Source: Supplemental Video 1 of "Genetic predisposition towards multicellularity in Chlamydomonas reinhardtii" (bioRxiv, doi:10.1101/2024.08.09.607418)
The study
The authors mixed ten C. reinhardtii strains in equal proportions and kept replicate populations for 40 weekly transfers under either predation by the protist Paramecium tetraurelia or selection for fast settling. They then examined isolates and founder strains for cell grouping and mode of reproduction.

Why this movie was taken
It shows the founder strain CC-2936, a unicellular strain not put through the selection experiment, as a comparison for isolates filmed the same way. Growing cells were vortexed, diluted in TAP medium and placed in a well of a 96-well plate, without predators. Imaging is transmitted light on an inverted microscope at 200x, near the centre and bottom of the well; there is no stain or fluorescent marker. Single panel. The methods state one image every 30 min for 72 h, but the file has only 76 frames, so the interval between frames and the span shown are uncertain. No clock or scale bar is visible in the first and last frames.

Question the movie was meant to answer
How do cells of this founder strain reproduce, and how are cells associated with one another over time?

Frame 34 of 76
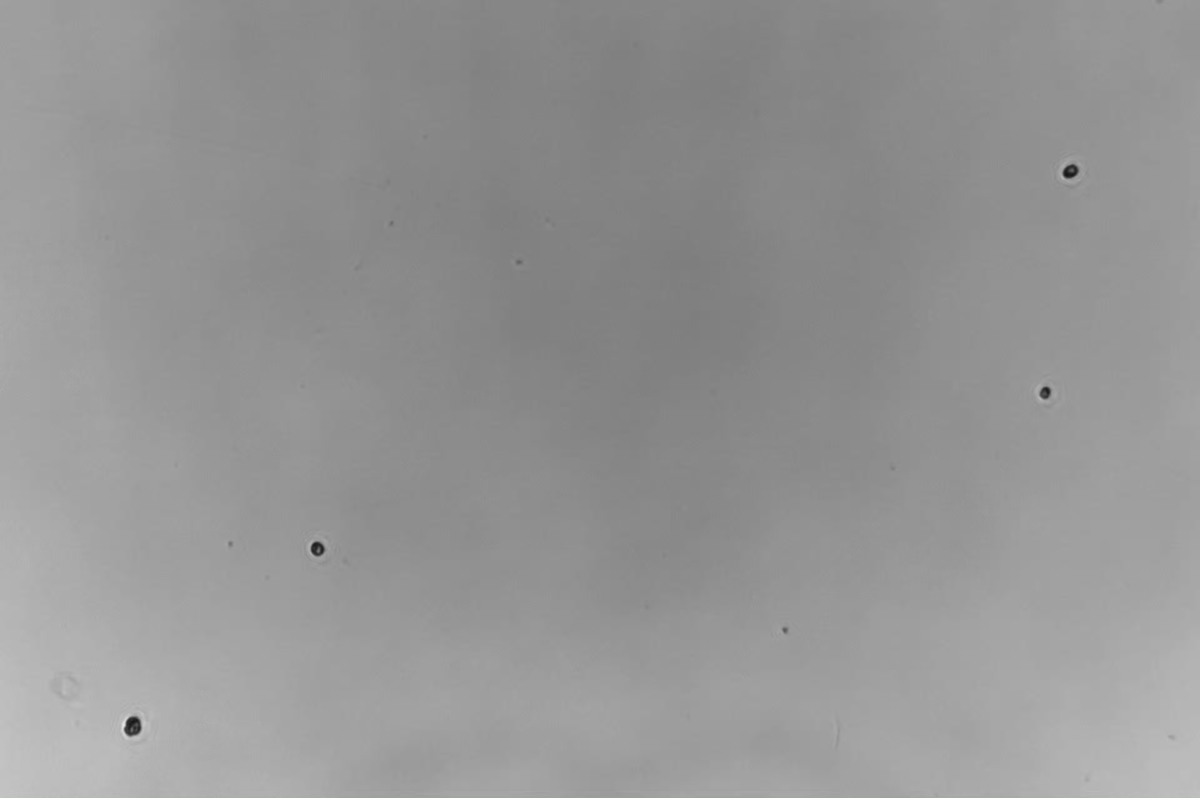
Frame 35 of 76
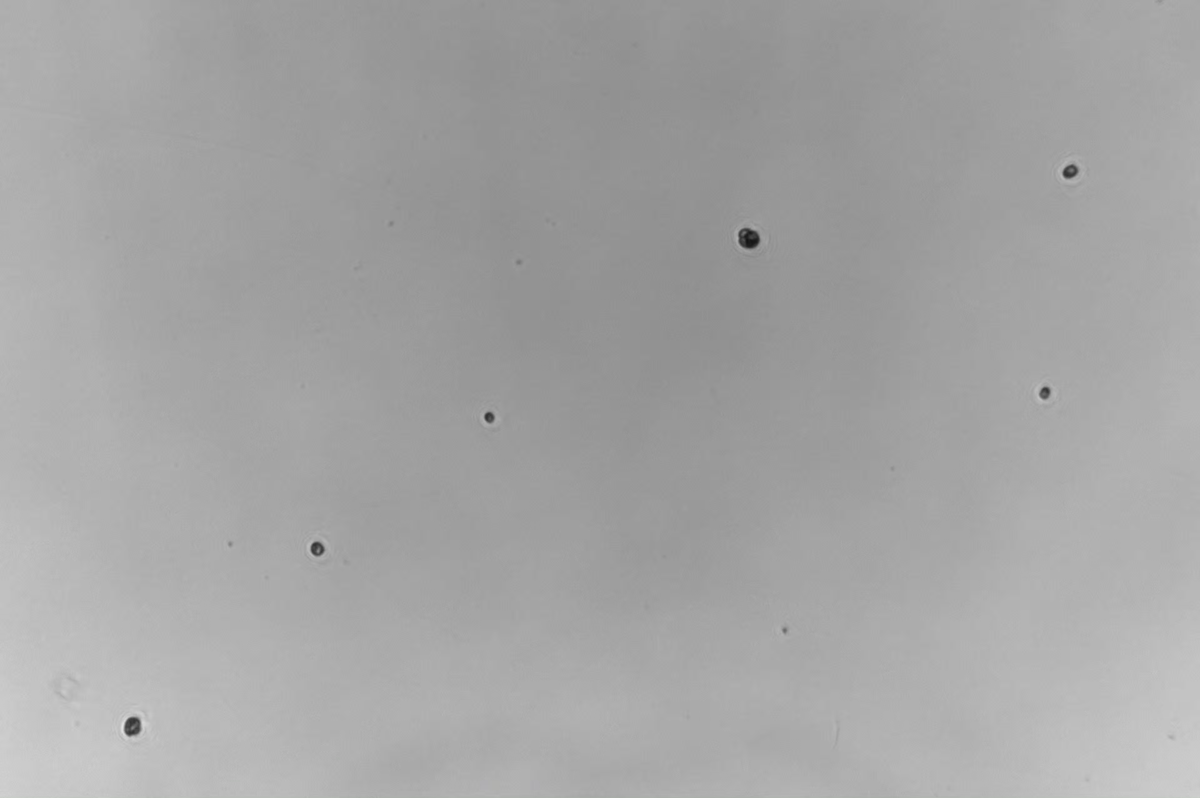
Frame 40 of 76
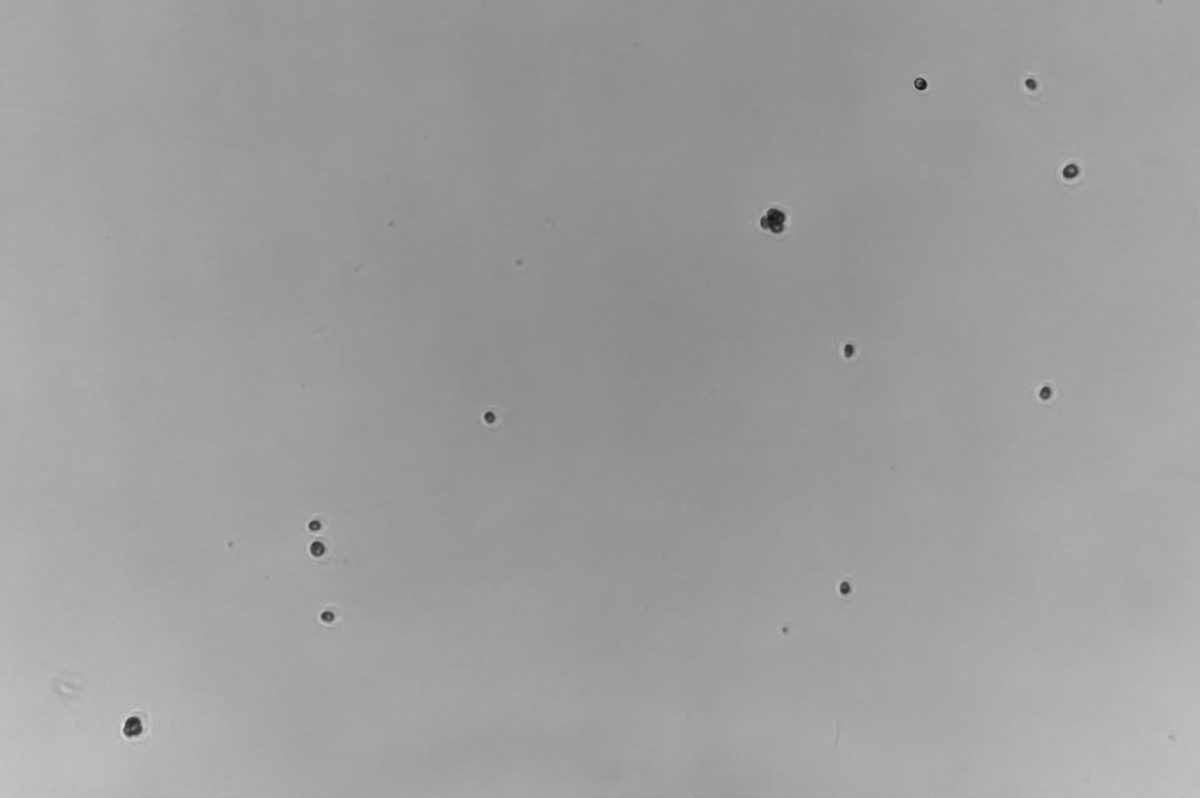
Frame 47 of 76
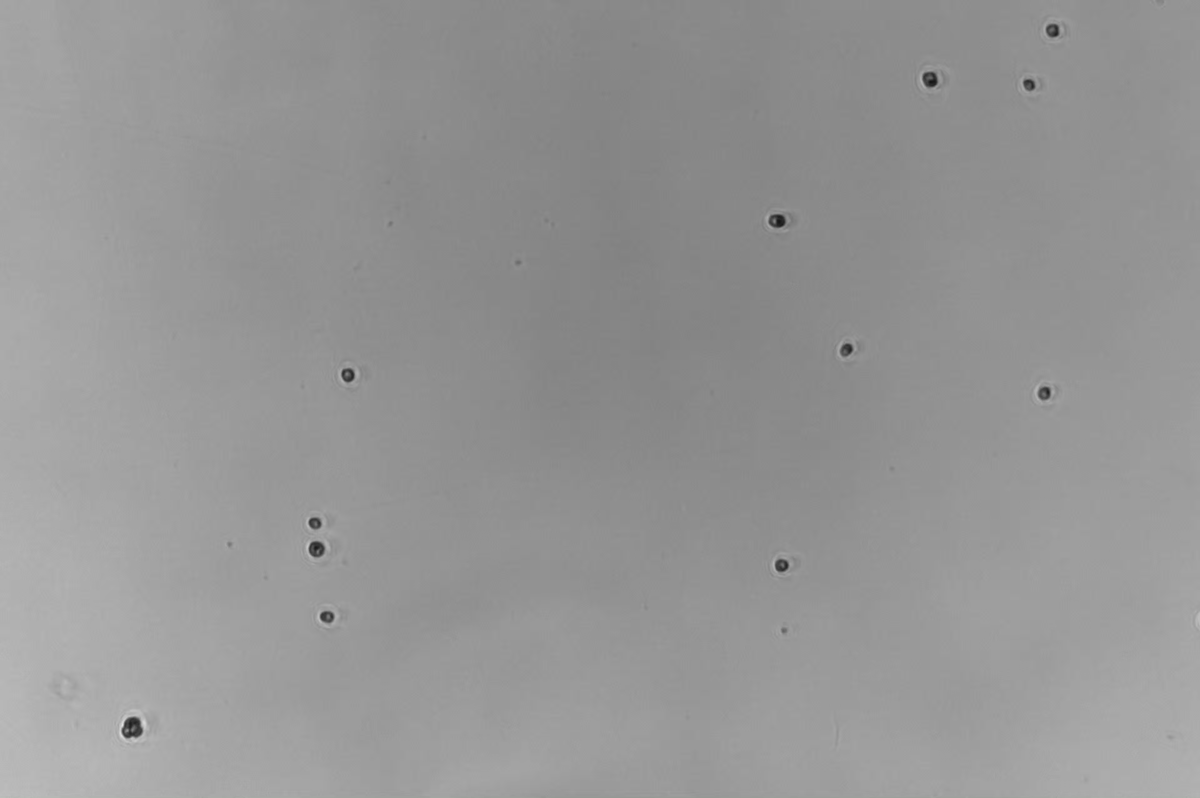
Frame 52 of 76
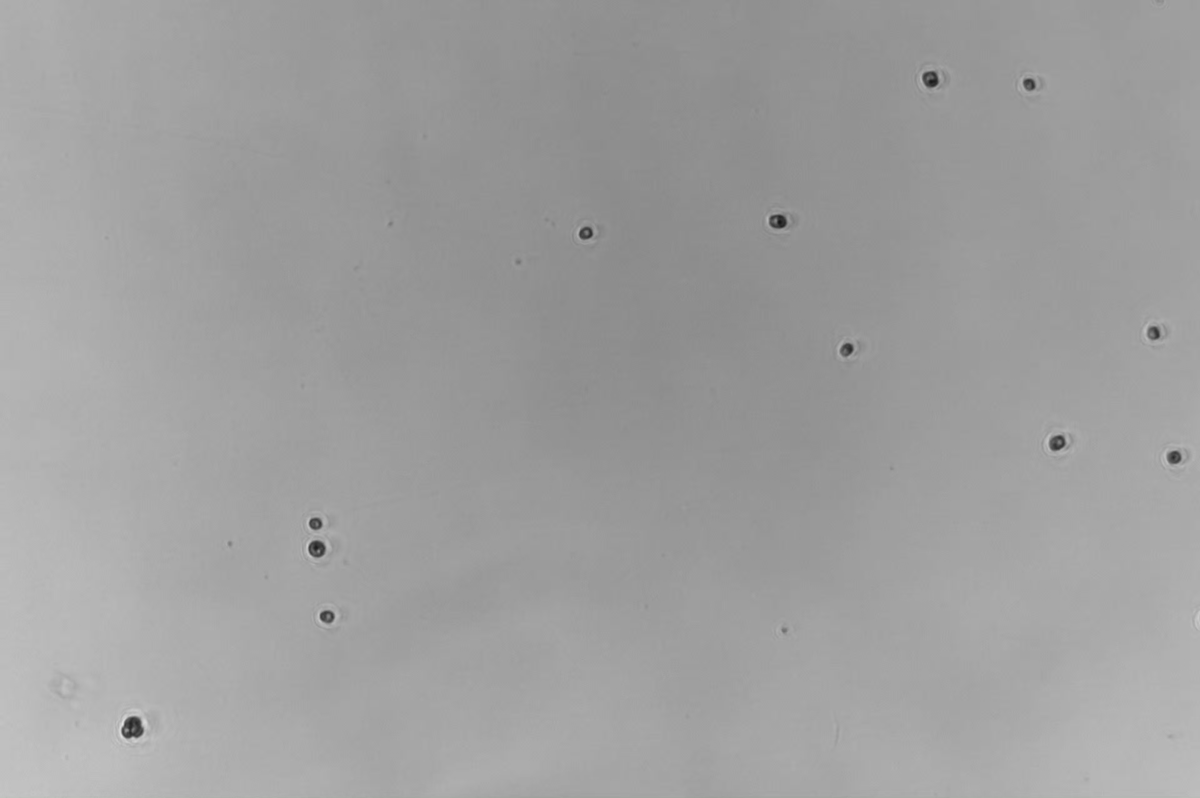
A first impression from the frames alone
A founder mother cleaves and then keeps her brood joined for the rest of the movie. Seen: one body, followed alone since frame 22, becomes partitioned in frames 33-34 with no neighbour arriving, then stays a lobed group to frame 76 without visibly losing a daughter. Known: C. reinhardtii daughters normally digest the mother wall and swim off soon after multiple fission. Inference: this 'unicellular' founder strain produces at least occasional clonal, palmelloid-like groups without predators or settling selection. That would be standing or plastic variation that the selection experiment could act on, and it means a group in an evolved isolate is not by itself evidence of evolved grouping.

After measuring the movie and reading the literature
One ancestral alga brood stays joined and grows
In the movie meant to show a single-celled ancestor, one of three cells seen to divide kept its daughters in contact and growing for the last 43 frames (probably about 21 hours), while other broods were gone within about seven frames, so the long-lasting group is an exception of unknown cause.

Two things limit this finding. Only one brood shows it: of four broods in the founder movie, one came apart at frame 42, one vanished by frame 75 about six frames after cleaving, one was still joined after 14 frames when the movie ended, and one lasted 43 frames. And the tests of cause (wall stain, hatching enzyme, replicate wells) cannot be run here.

Chlamydomonas reinhardtii divides several times inside the mother wall and normally releases its daughters. The paper cites this movie to show that founder CC-2936 forms clusters only transiently. Two broods agree with that. The first settled cell does not.

It lands in frame 22, grows alone, changes internally in 31-32 and is partitioned by 33-34. Area passes smoothly through division (283, 283, 296, 289, 289 px), while a real arrival elsewhere makes a clear step. Cleavage made the group. Area then climbs to 558 px at frame 71 with no loss, where a dispersing brood drops from 484 to about 190 px. Its slope matches four neighbouring single cells, so it is alive. How much it grew is less certain, because cells spreading flat also add area. From frame 46 to 71 the outline hardly changes and area rises 1.5-fold, or 1.9-fold in volume if depth scales. In published single-cell culture a daughter had grown about 1.26-fold at hatching. Time is inferred: at 30 min per frame, retention is at least 21 h.

What holds the daughters is unknown. No wall or matrix is resolved. Twelve of 16 settled single cells also sit still until the end, and separately landed cells remain touching. Daughters that hatched but never swam off are therefore a serious rival.

The paper half-reports this. It allows occasional founder clusters during reproduction, and Fig. 3G shows two- and three-cell points on day 3, but persistence is not measured. The broader idea is printed: evolved grouping may co-opt an existing palmelloid response, and field strain JG4-1 forms daughter clusters that separate late and incompletely without predators. What is left as new is one followed brood in the strain that gave rise to three evolved lineages.

At frame 71 that brood falls within the size range of three evolved groups at the start of their movies (414-585 px). Whether it would divide again as a group is unseen. The other four replicate wells, filmed to 72 h, with hatching enzyme added to some, would decide. One brood does not show heritable variation or a cause.

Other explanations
(1) Daughters hatched but were immotile or stuck and stayed in contact: 0.35, the main rival. For: of 16 settled singles tracked for 3 or more frames, 12 stay to the end without moving and only 4 leave ((1070,171), (1045,393), (489,417), (778,220)); separately landed singles stay touching for 16-36 frames. Against: lobes stay tightly overlapped and scale together.
(2) Ordinary pre-hatching stage, slow in this well: 0.15. For: flat spreading could explain much of the early area gain. Against: 43 frames, when broods (c) and (d) were gone within about 7.
(3) Sick mother or abnormal division: 0.07. For: only three clear lobes. Against: growth like neighbours'.
(4) Aggregation: 0.02. Against: no area step at 31-35, while a known arrival makes one.
(5) Splice or focus artefact: under 0.02. The group grows through many undisturbed frames.
(6) A local effect of the well, light or medium may underlie any of these; one of five replicates is available.
Rivals 1 and 2 concern mechanism and overlap with the main account.

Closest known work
Nearest: PMC13525550 (opened). Field strain JG4-1 forms daughter clusters that stay together through the dark and separate incompletely at daybreak, while lab daughters separate promptly. Same: clonal non-separation in an unselected field strain. Differs: another strain, population images, not one mother followed.
PMC6382799 (opened): wild-type dividing cluster is transient; palmelloid propensity varies among strains; evolved grouping may co-opt a plastic palmelloid response. The first reader's evolutionary idea is already there.
PMC8270964 (opened): groups also evolved without predators in four of ten lines.
PMC10250200 (opened): palmelloids of two to four cells correlate with larger groups in wild green algae.
PMC10179368 (opened): CC-4414 palmelloids under high light.
PMC5607191 (opened): fap265 mutants fail to hatch, with larger daughters.
PMC2955706 (opened): growth before hatching and the rotation stage; benchmark.
Left as new: only a single followed CC-2936 brood staying joined for at least 43 frames.

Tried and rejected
An earlier reading that 3 of 3 broods cleaving in view were unhatched at the end: withdrawn, because the track of (426,104) stops at frame 74 and the body is absent at 76. The plain 2.7-fold volume figure: narrowed, because flat spreading inflates it. Watershed lobe counts: failed on a plainly lobed brood. A search for an enclosing wall: not resolvable. Frames 72-76 as a second division: rejected, because the light change stripes neighbouring cells too. The clump near (320,538): separate arrivals. A founder hatching-failure rate: rejected with four broods.

